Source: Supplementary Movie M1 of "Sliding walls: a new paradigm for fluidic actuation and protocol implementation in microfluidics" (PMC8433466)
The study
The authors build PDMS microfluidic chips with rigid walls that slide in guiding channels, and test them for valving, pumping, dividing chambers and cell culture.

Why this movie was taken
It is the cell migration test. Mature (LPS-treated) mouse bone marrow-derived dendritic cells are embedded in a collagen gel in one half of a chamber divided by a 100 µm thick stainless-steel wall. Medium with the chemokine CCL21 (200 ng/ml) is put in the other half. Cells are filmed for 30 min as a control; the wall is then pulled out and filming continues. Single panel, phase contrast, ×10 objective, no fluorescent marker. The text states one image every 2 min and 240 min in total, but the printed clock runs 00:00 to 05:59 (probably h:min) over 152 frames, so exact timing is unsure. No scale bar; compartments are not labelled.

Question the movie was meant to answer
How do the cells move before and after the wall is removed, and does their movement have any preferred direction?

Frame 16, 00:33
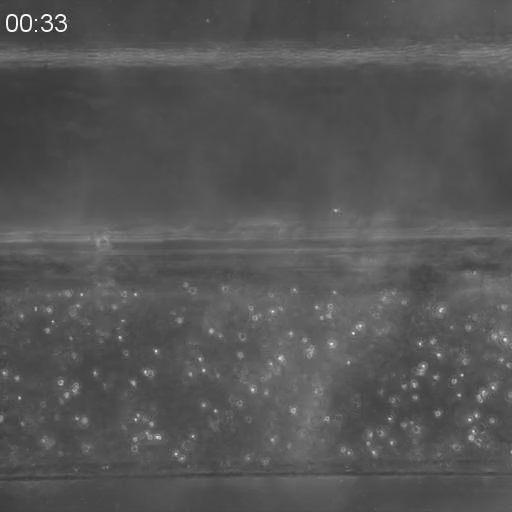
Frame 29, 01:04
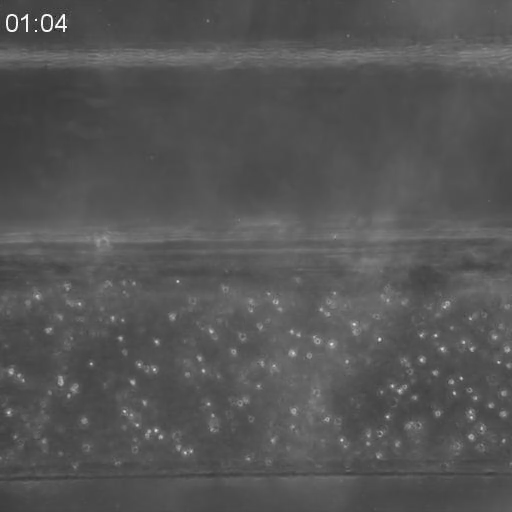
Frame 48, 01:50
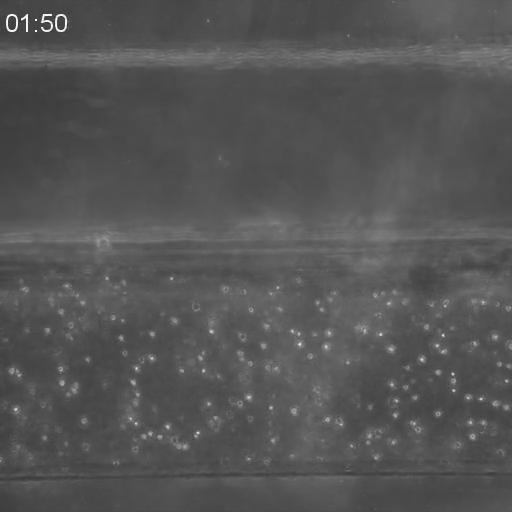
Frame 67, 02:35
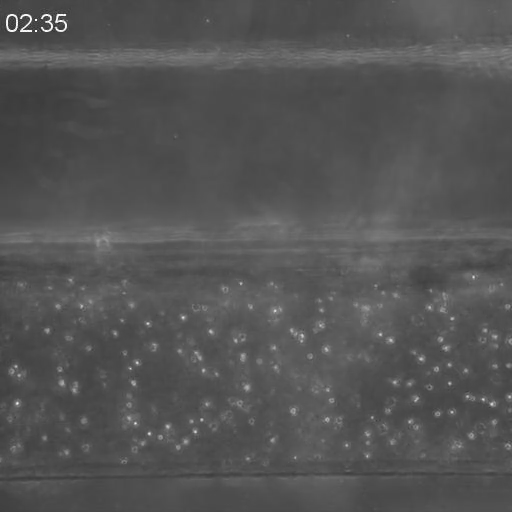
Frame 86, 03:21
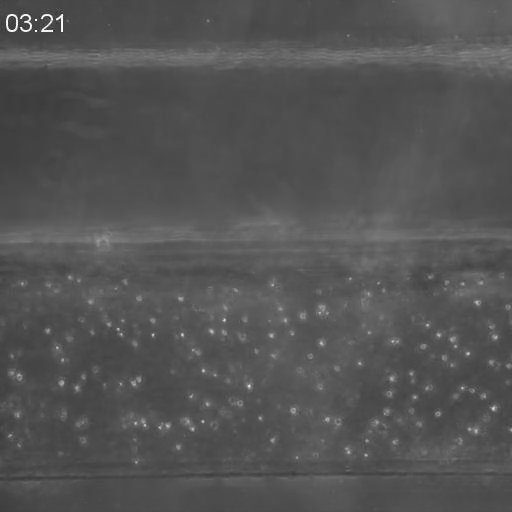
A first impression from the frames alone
Deep cells may respond in two phases: early bias, near loss, then recovery. The recorded counts show bias toward CCL21 at all depths by 01:04, nearly none in the deepest third by 01:50 (8 toward, 5 away) while edge cells stayed biased, and strong bias at all depths by 03:21. A simple front diffusing in from the edge should not reach deep cells early and then fade. Inference: pulling the wall may have pushed a pulse of CCL21 inward that flattened or was bound, or the cells may have adapted to it, before a lasting gradient formed by diffusion. Small counts could also produce the dip.

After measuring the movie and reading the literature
Immune cells respond to chemokine, ease off, recover
In one movie, dendritic cells in a gel moved on average toward a chemokine soon after a wall was pulled out, lost much of that bias for about an hour and then moved toward it strongly, but the dip is modest, uneven across the field and not shown to be special to deep cells.

The question was whether dendritic cells deep in the gel answer CCL21 in two phases: early bias, near loss, then recovery. The tests that would show a cause, namely imaging CCL21, removing the wall without chemokine and repeating the run, could not be done.

I tracked the bright cells. On average the two-phase course is there. After wall removal the cells move toward the chemokine side (+25 px per 100 frames [18,33]); about 35 min later this is +7 [1,13]; near 3:30 on the clock it is +49 [40,58]. The deep third goes +21, -3 [-14,8], +36, and its movers toward and away are 24/6, 11/8, 16/6 and 23/2, in line with the first reader.

The lull is much weaker evidence than the rest. Followed as individuals, 102 of 177 cells at all depths lose bias into the lull (p=0.002), but only 31 of 64 deep cells do (p=0.285); the deep mean falls because a minority of cells change a lot. The lull is clear in the left half of the field and missing in the right quarter. Counts of movers do not prove it (Fisher p=0.12 deep). Nor is it special to deep cells: the edge falls from +29 to +10, and the deep-minus-edge difference spans zero. The recovery is firm: 83 of 116 cells gain bias, 32 of 45 deep.

The early bias is not gel creep. The view jumps sideways in one frame when the wall goes, but 58 cells that stay put later shift only 0.47 px [-0.07,1.03] in the next half hour, against 3.65 for 74 motile ones.

The interpretation stays open. The first reader held that a simple front could not reach deep cells early and then fade. With free diffusion in two closed halves of about 0.5 mm it can: the deep gradient peaks within about 10 min and mostly fades within an hour (scale inferred). But labelled CCL21 scarcely enters deep collagen in the first 30 min, a slow-diffusion model peaks deep during the lull, and free diffusion cannot give the recovery. A push from the wall, a brief mechanical response, adaptation, rising responsiveness after a short LPS dose and chance all remain.

The source paper pools depth and uses three windows, calling 30-120 min non-directional. It reports the late attraction, not the early bias or lull. The nearest paper I opened, PMC9234131, shows slow CCL21 gradient build-up and poor guidance far from the source. What would be new is only the early bias and partial lull, in one chip and one run.

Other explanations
1. Chance, tracking noise or uneven sampling makes the dip (about 25%; the late rise stays real). For: 31 of 64 deep cells fall, p=0.285; right quarter of the field has no dip; one run, related windows, edge bias away in the control. Against: 102 of 177 overall, p=0.002; immotile cells do not shift.
2. Wall removal pushes fluid or a CCL21 pulse inward (about 15%). For: the chip moved at frames 14-15 and the chamber's upper edge shifted about 5 px relative to the lower; a left-right difference fits a wall pulled along one direction. Against: no tracer; gel still by frames 16-17.
3. Mechanical or medium disturbance, not CCL21, biases cells briefly (about 12%). For: timing, left-right difference. Against: direction toward the source. Untested without a chemokine-free control.
4. Adaptation or desensitisation, then recovery (about 8%). For: the share of moving cells also dips, 43% to 21% to 47%. Against: DCs stay directed in stable CCL19 gradients (PMC9395945).
5. For phase two only: cells gain responsiveness during filming after a 30 min LPS dose (delay before use not stated). Inference.
6. A dip confined to deep cells: not supported (interaction CI spans 0).

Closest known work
Nearest: PMC9234131 (opened, passages). Labelled CCL21 in 3D collagen forms a short steep gradient settling by about 180 min; human DCs far from the source move but are not directed. Same: CCL21, collagen, weaker direction with depth. Differs: no early phase then lull in the passages read. What would be left as new is only the early bias and partial lull before the known lasting response.
PMC9395945 (opened, passages): BMDCs lose direction when a CCL19 gradient is removed or made uniform; weak transient response to slow waves. Differs: flow-set gradients, CCL19, no gel.
PMC9225946 (opened, passages): neutrophils search then run, within minutes, in zebrafish. Differs: cell, timescale, order.
PMC10562802 (opened, passages): T cells chemotax to CCL21; no such sequence in the passages read.
PMC5098208, PMC6909357, PMC5430824 (not opened; abstract openings only): chemokine devices and assays.

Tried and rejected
Passive gel drift as the source of the early bias: rejected by 58 later-immotile cells. The sideways jump: confined to frames 14-15. Threshold effects: pooled contrast holds at four brightness cuts, p<=0.004; deep alone weakens to p=0.063 at the highest. Gel patches moving together early: neighbour correlation -0.01. Deep-specific dip: not shown. Mover counts as proof: too weak. Same-cell test of the deep dip: most cells do not fall, p=0.285. Uniformity across the field: failed. Failed scripts: checks, redone as 21 and 31. The phase-correlation drift estimates in a check were unreliable on horizontal chip edges.

